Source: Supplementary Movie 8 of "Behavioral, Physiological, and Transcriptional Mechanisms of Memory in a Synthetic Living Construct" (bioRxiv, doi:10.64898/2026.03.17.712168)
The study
The authors make basal Xenobots, self-moving balls of tissue grown from Xenopus laevis embryonic ectoderm explants (animal caps) with no sculpting, scaffolds or genetic editing. They have no nerves or muscles and move by cilia on multiciliated surface cells. The study examines their movement and their responses to chemical stimuli.

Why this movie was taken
It is part of the basic description of unstimulated, mature (day 7) Xenobots, which are sorted by movement into spinners, rotators and arcers/straight-liners. This one is labelled Rotator. A single Xenobot was filmed in brightfield at 33 frames per second in a glass depression slide, in medium with fine carmine particles as flow tracers. The single panel shows not the raw image but velocity fields calculated by particle image velocimetry (PIVlab), described as covering 40 frames. Black arrows give local flow direction; colour gives speed, from dark blue (about 0.012) to dark red (8.3), in units of 1e-05 m/s. No clock or scale bar is printed; playback speed is not stated.

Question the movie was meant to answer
Where, in what direction and how fast does fluid move around a rotator Xenobot, and how does this behave over time?

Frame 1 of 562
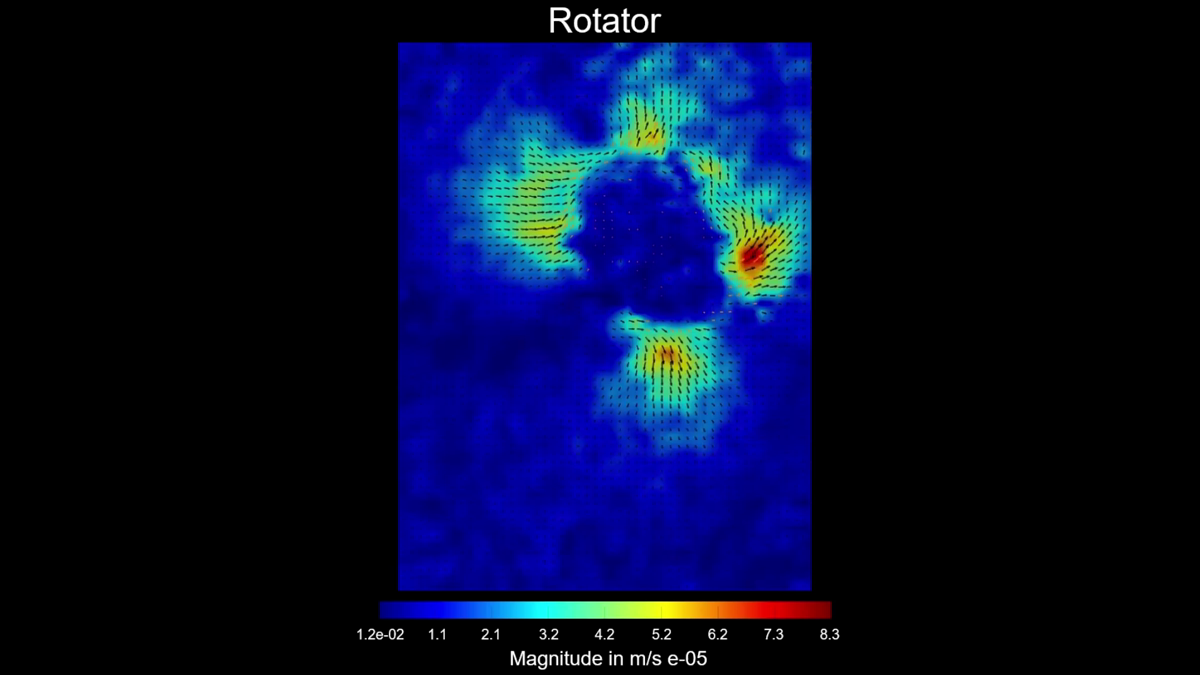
The Xenobot is driving water from a few separate parts of its surface rather than all around. It is a ball of ectoderm that, as in tadpole skin, forms a mucociliary epithelium. Multiciliated cells scattered among secretory and other epidermal cells each carry many motile cilia, whose asymmetric strokes push fluid along the surface. In the embryo, planar polarity and flow align these strokes along the body. An explant lacks much of that body-wide patterning, so its ciliated patches may pull in different directions. At this scale viscosity dominates and there is almost no coasting, so the sum of these forces and torques sets the motion at each moment; a net torque would make a rotator.

The tracers show four main active sectors around the body. The strongest, on the right flank, reaches about 80 µm/s, with flow fanning away from the body; the upper sector and the lower one, which peaks at roughly 60–70 µm/s, also send water away. On the left flank a broader, slower stream runs toward the surface, probably as replacement water. The fans reach about a body radius or more before slowing; between sectors and farther out, flow falls below about 10 µm/s, as expected when forcing in viscous water fades with distance. The low values inside the outline do not report tissue speed or rotation. The movie will test whether these jets persist, shift or turn with the body.

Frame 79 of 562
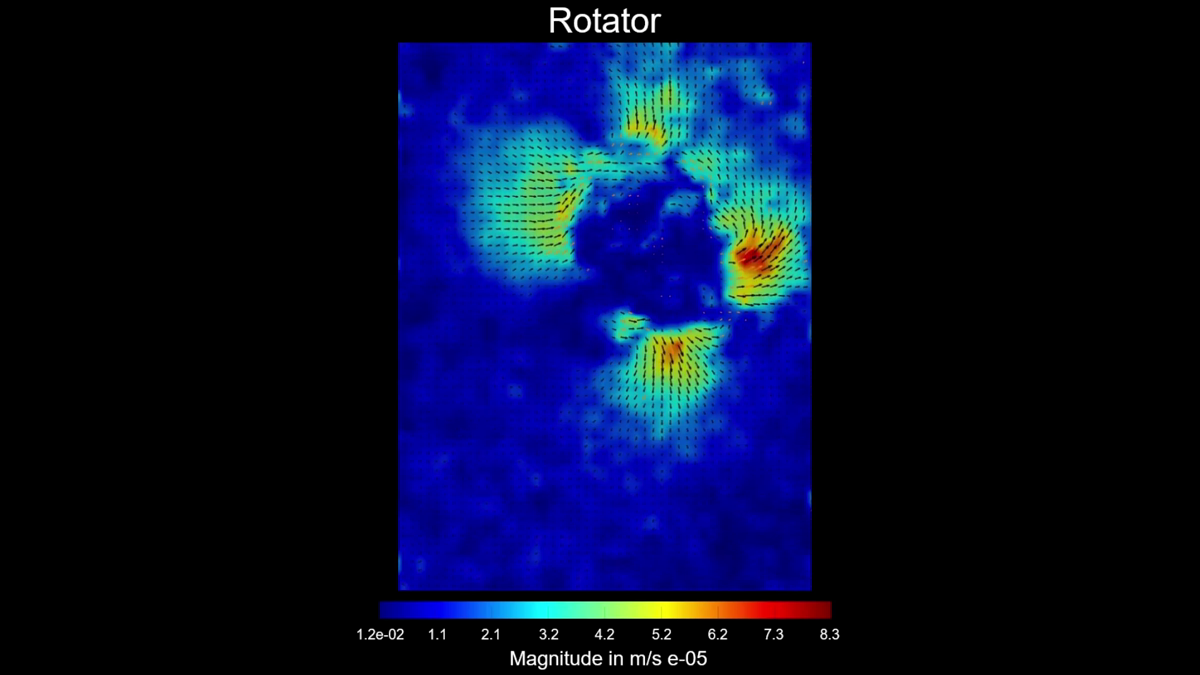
The same ciliated patches keep working, and the body has not visibly turned. All four active sectors keep their places around the Xenobot, which supports local, fixed pumps and argues against a wandering wake. Their measured speeds flicker: the upper sector rises to about 70–80 µm/s mid-interval and then falls back, the lower one weakens and recovers, and the right flank stays among the strongest.

Part of that flicker is probably not ciliary. When the upward flow gains and the downward flow loses, slower water well away from the body changes by a similar few µm/s in the same sense, as if the medium as a whole had shifted slightly upward.

The lack of a visible turn does not contradict the rotator label. If the 40 source frames are consecutive, this interval spans only about 0.2 s, too short for a slow turn to show. *Xenopus* multiciliated cells typically beat at tens of hertz, so 33 frames per second samples roughly one beat per frame. Any remaining flicker could reflect beat phase, or uneven carmine in each patch, as easily as real changes in ciliary drive.

On the left, inflow bends along the upper shoulder toward the upper sector, probably feeding it.

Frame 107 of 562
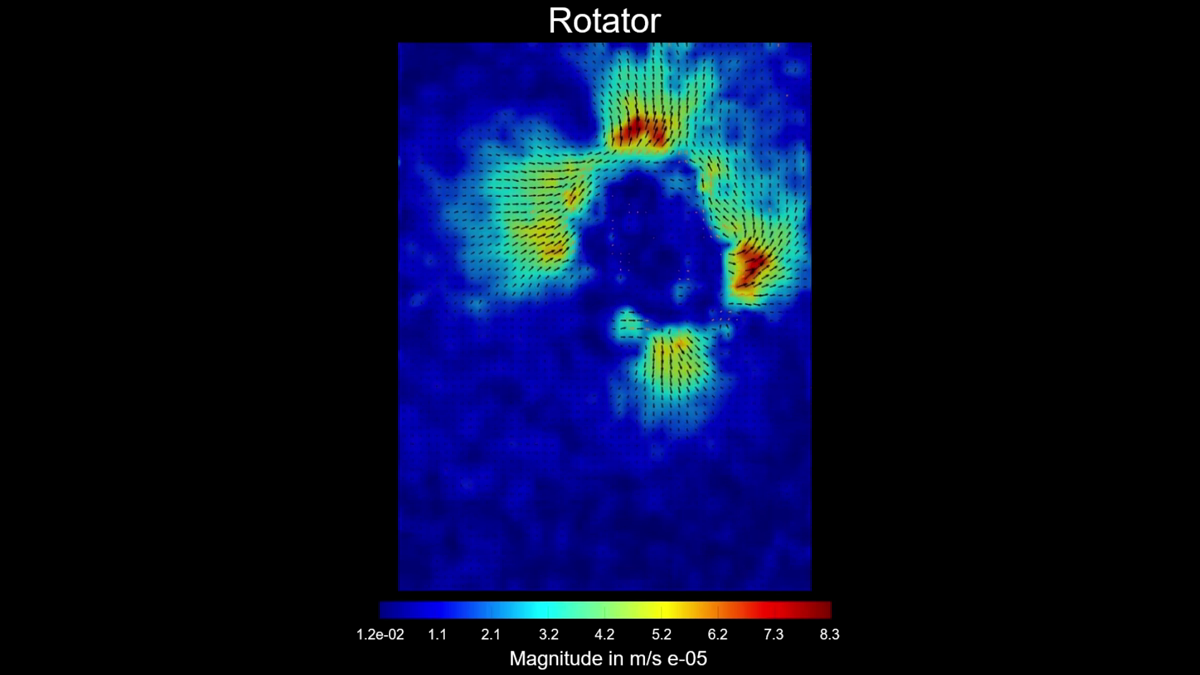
Much of the change between the Xenobot's upper and lower flows here is a small shift shared by all the water, so it does not show that ciliated patches vary independently. The upper outflow recovers from about 60 to roughly 80 µm/s while the lower outflow weakens from about 65 to 50–55 µm/s and reaches less far; the right flank stays near 80 µm/s. The upper water runs upward and the lower water downward, so one upward displacement of the medium by several µm/s strengthens the first and weakens the second. Slower water farther out changes in the same sense. The upper peak gains more than that, so some local variation, in cilia or in carmine sampling, remains.

The switch is abrupt because each velocity field is held for many movie frames, so it reflects one new flow estimate, probably only about 0.03 s later. That is too short to show a gradual ramp.

As the upper outflow strengthens, the left-hand stream runs more continuously over the shoulder into it, supporting the idea that this stream feeds it. With negligible inertia, the surrounding water would adjust almost at once.

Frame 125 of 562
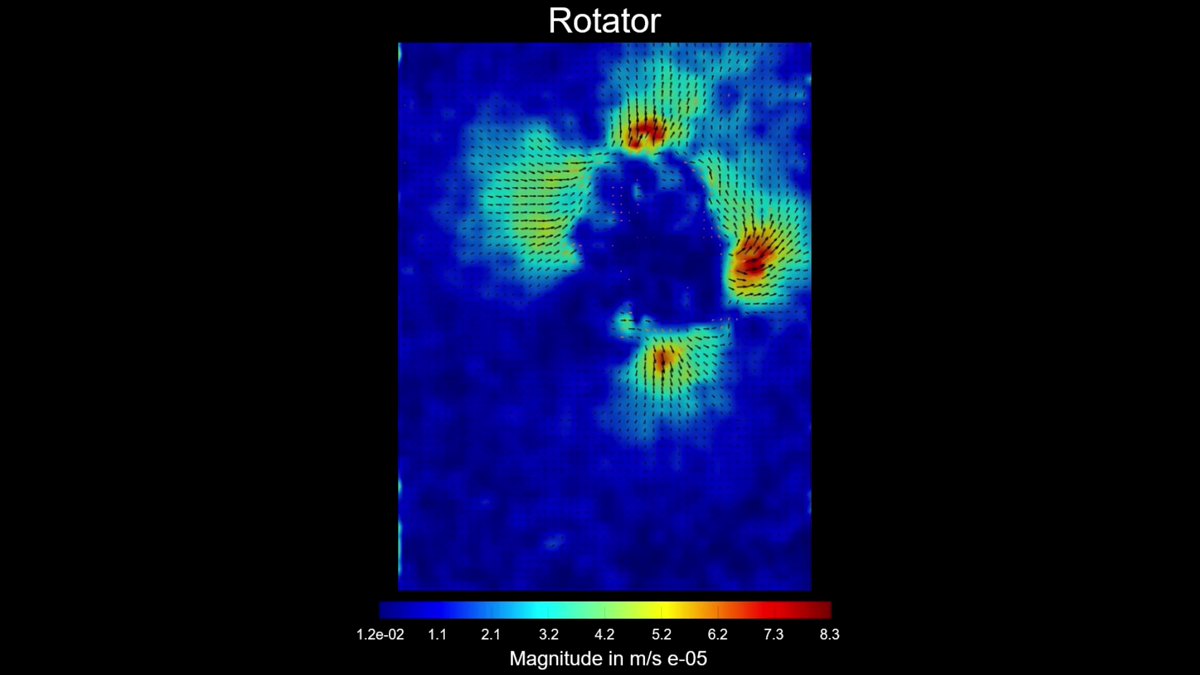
The ciliated patches keep pumping from the same places on the Xenobot, and their measured output still flickers. The upper sector drops from about 80 to 60 µm/s and then returns to about 80, while the right flank stays near 80. The lower outflow rises in two steps, from about 55 to 60–65 and then 75–80 µm/s. The lower peak keeps rising in the second step although the medium as a whole shifts slightly upward, against its flow, so that rise is local.

The lower sector's flow first reaches farther from the body, then pulls back as its peak rises. In viscous flow, one patch simply beating harder should speed up the near and far water together. A shared upward shift would itself shorten this downward fan; the activity may also have moved among neighbouring multiciliated cells, or uneven carmine may have distorted a brief estimate.

The left stream weakens to about 50–55 µm/s just as the upper sector recovers, so my earlier idea that it feeds that sector now looks less secure. Left-flank cilia may partly drive this stream themselves, and water could also reach the upper patch from above or below the imaged plane.

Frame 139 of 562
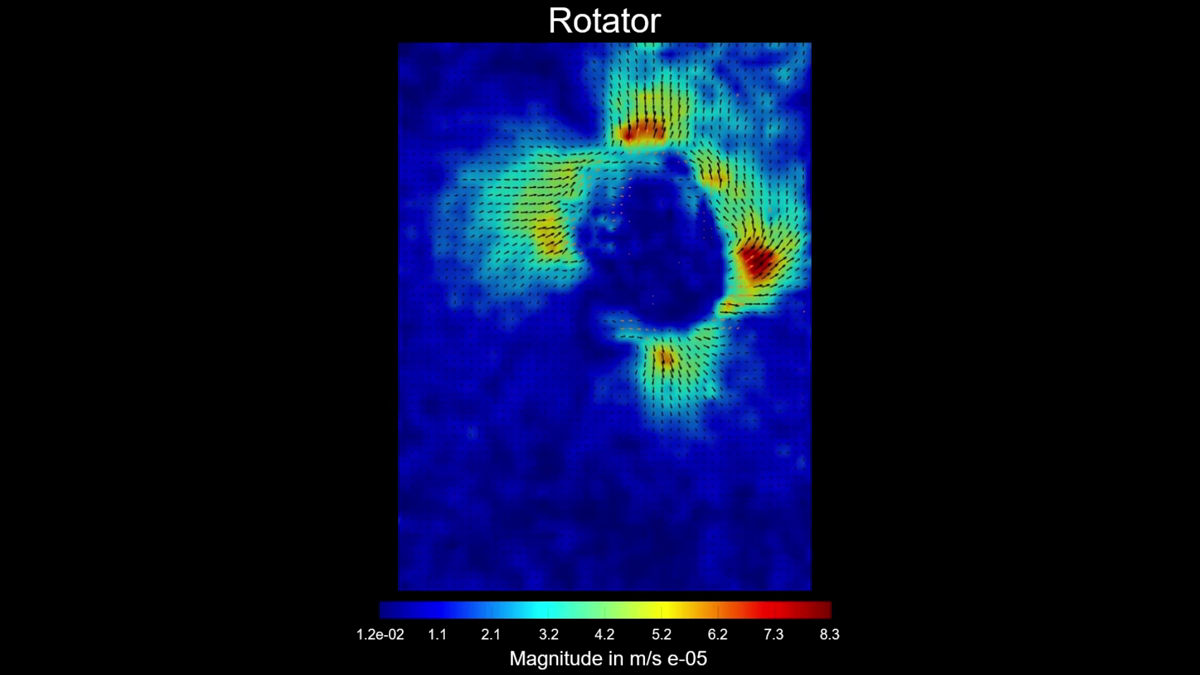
The Xenobot's ciliated surface now looks more continuous along its right side than my first picture of four separate pumps suggested. In a single switch to a new flow estimate, water along the upper right flank speeds up to about 55-60 µm/s, a small fast spot of similar speed appears at the lower right corner, and both join the right-flank flow, which stays near 80 µm/s. Multiciliated cells probably line this whole stretch, with the strong sectors marking where they are denser, better aligned or better sampled by carmine.

The upper sector eases to about 75 µm/s and the lower to about 65, within their earlier flicker. The left stream reaches 55-60 µm/s close to the surface and again follows the shoulder, so it may be partly driven by local cilia.

Flow tangential to the surface is what could supply a rotator's torque. However, streams along opposite flanks may partly cancel, and the body still shows no clear turn.

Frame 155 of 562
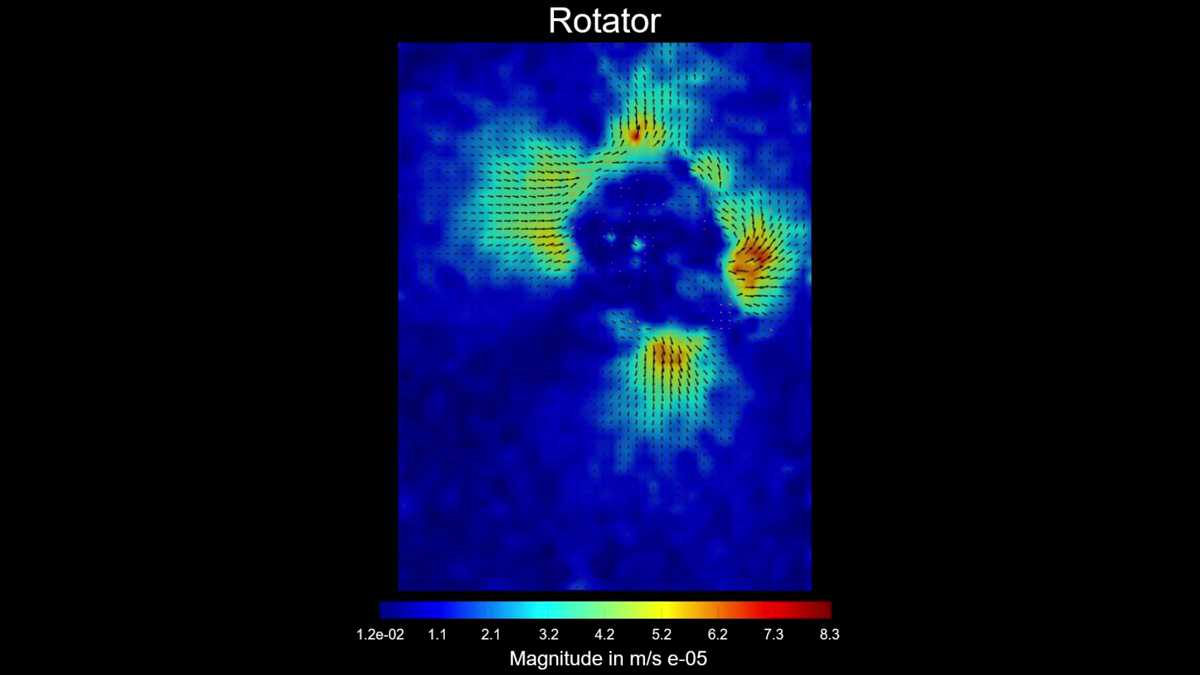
The Xenobot's flow seems to shift toward its lower side in one new estimate, but most of this swing belongs to the whole medium and not to its cilia. The lower outflow keeps a peak of about 65 µm/s while its fan widens and reaches farther, the upper sector shrinks to a small spot near 70 µm/s, and the fast stretch along the upper right flank slows to about 45 µm/s. All three fit a downward displacement of the water by several µm/s, which helps downward flow and opposes upward flow. Slower water farther out changes in the same sense, so recruiting more multiciliated cells on the lower side is not needed.

The right flank drops from about 80 to 65–70 µm/s, more than the shared shift predicts for water leaving obliquely, so a local fall in drive or poorer carmine sampling probably adds to it. The lower right spot disappears, so the continuous band I described last time is weak evidence for an unbroken ciliated lining.

The left stream broadens at about 50–55 µm/s while the upper outflow weakens. That further loosens the link between them and leaves room for local cilia, or for exchange with water outside the imaged plane.

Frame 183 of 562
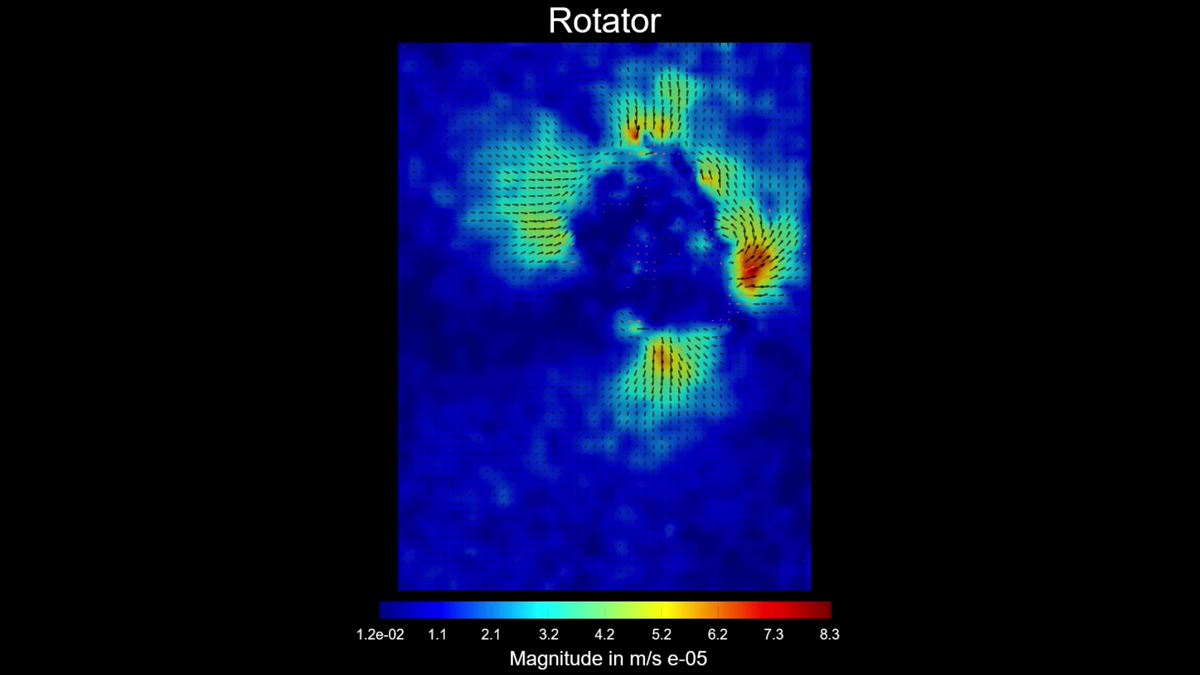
The multiciliated cells along the Xenobot's right side move water faster again in one new flow estimate. The right flank recovers to about 75–80 µm/s, and the upper right flank again speeds up to about 55–60 µm/s, with a stream along the surface linking the two. The water as a whole shifts very little at this step, so this recovery is local. Because the upper right stretch has faded and returned in the same place, I now think a fixed group of multiciliated cells there is likelier than my last note allowed, although an unbroken ciliated lining remains unproven.

The upper sector now shows two neighbouring peaks, about 70 and 60 µm/s, so it may contain at least two ciliated groups whose strokes are not in step; uneven carmine could also split it. The lower outflow keeps a peak near 60–65 µm/s but narrows and reaches less far, and the left stream slows to about 45–50 µm/s. Scattered slow patches in the distant water do not join these jets and are probably tracer noise.

Since the first frame the whole pattern has turned clockwise by only a degree or two, too little to see from one estimate to the next.

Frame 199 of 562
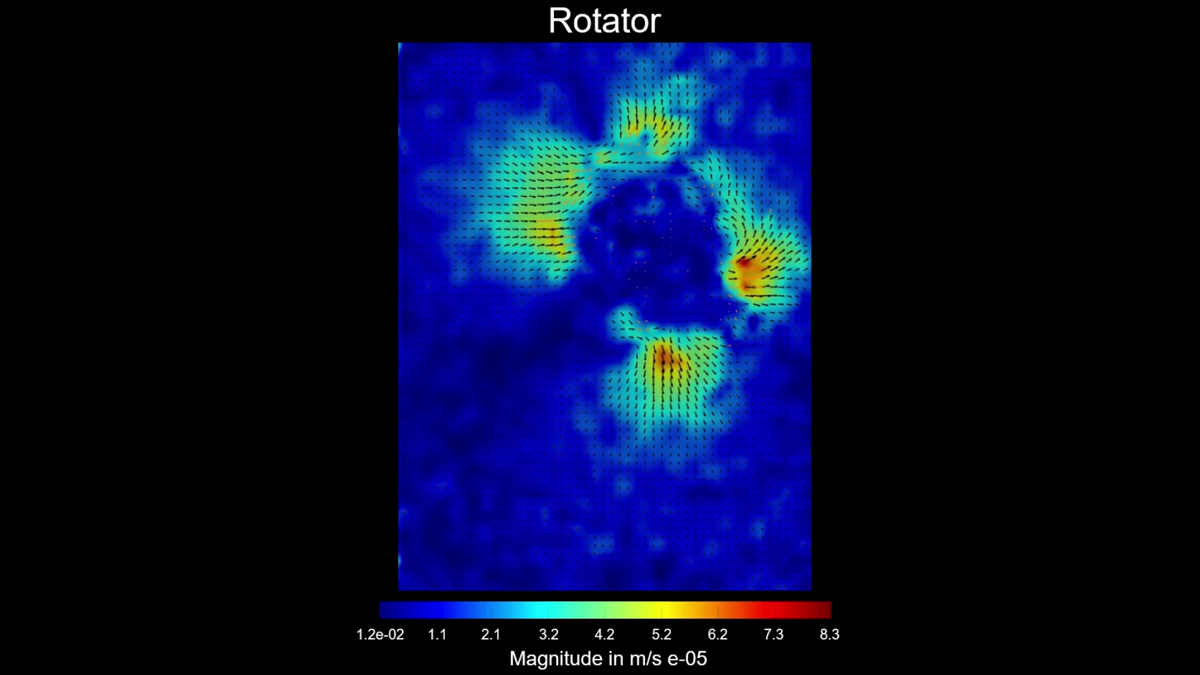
Over two new flow estimates the Xenobot's upper and lower flows trade strength, mainly because the water around it is displaced first upward and then downward. In the first estimate, the upper outflow merges into a broad, far-reaching fan peaking near 70–75 µm/s and the right flank reaches about 80, while the lower outflow shrinks to about 50–55. In the second, the upper peak falls to about 55 and the upper right flank slows to about 35, while the lower outflow spreads and recovers to about 70.

A swing of about 9 µm/s shared by all the water accounts for most of this: upward flows gain and lose together, and the downward flow does the opposite. Distant water looks slow throughout only because its own speed is so small, but its fans change in the same sense. Ciliary forcing should fade with distance, so movement of the medium is likelier than an alternation between ciliated groups.

The left stream runs mostly across this displacement and remains near 55–60 µm/s, which favours some local drive. A small stream along the lower left corner, running toward the lower outflow, fades and returns with it, so it may supply it.

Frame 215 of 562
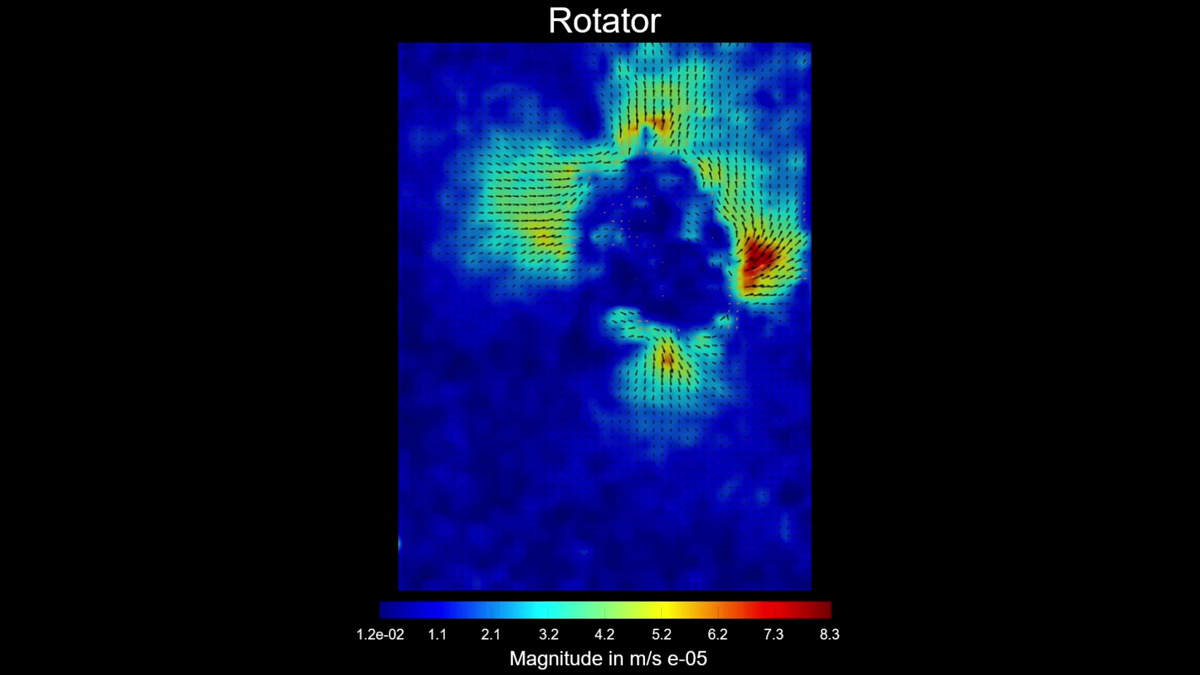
The Xenobot's upper and right flows strengthen and its lower flow shrinks in one new estimate, largely because the surrounding water shifts back upward. The upper outflow rises from about 55 to 65–70 µm/s and again reaches far from the body, the upper right flank recovers to about 50, and the lower outflow keeps a small peak near 65 but narrows. A shared upward change of about 7 µm/s explains most of these.

The right flank exceeds 80 µm/s over a wider core, a larger gain at its peak than the shared shift would give water leaving obliquely there, so its multiciliated cells or their carmine sampling probably add to it. I cannot read a ciliary rhythm from the upper–lower swing itself: at 33 frames per second beats of tens of hertz would be undersampled, and the moving medium masks what remains.

The lower left stream persists near 35 µm/s, slightly extended along the surface, while the lower outflow shrinks. My view that it simply supplies that outflow is therefore less secure; local cilia may help drive it. The left stream eases only slightly, to about 50.

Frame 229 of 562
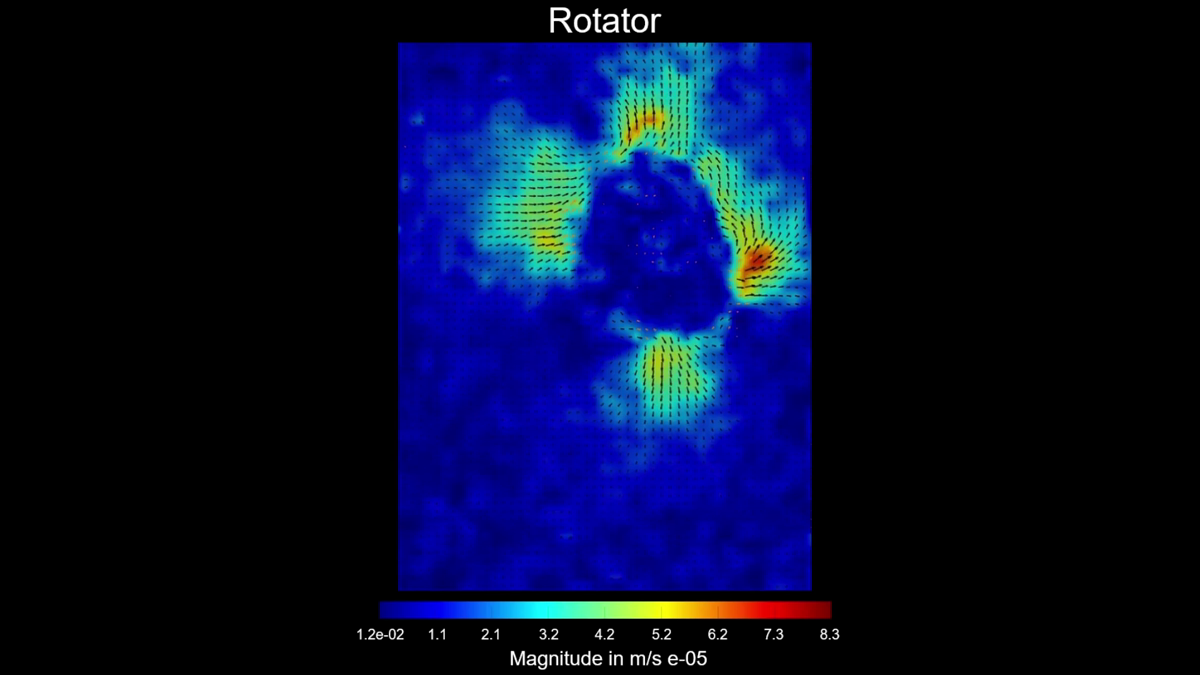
The Xenobot's ciliated patches keep their places, and several local speeds fall in one new flow estimate. The lower outflow's peak drops to about 50–55 µm/s although its core widens. The water as a whole shifts slightly downward at this step, which should have raised that peak, so this fall is local. Lower ciliary output at the moment of sampling, or uneven carmine, could cause it. The right flank's fastest core shrinks but stays near 75–80, while the upper right flank holds near 45–50 and still links to it. The upper outflow keeps a peak near 65 µm/s and its fan narrows, as the shared shift would predict.

The upper and lower sides therefore do not simply alternate, and a single ciliary rhythm linking them is unnecessary.

The lower left stream fades to about 20 µm/s as the lower core widens, and the left stream loses most of its link over the shoulder while the upper peak persists. Neither outflow seems to depend mainly on these in-plane streams, so some replacement water probably arrives from above or below.

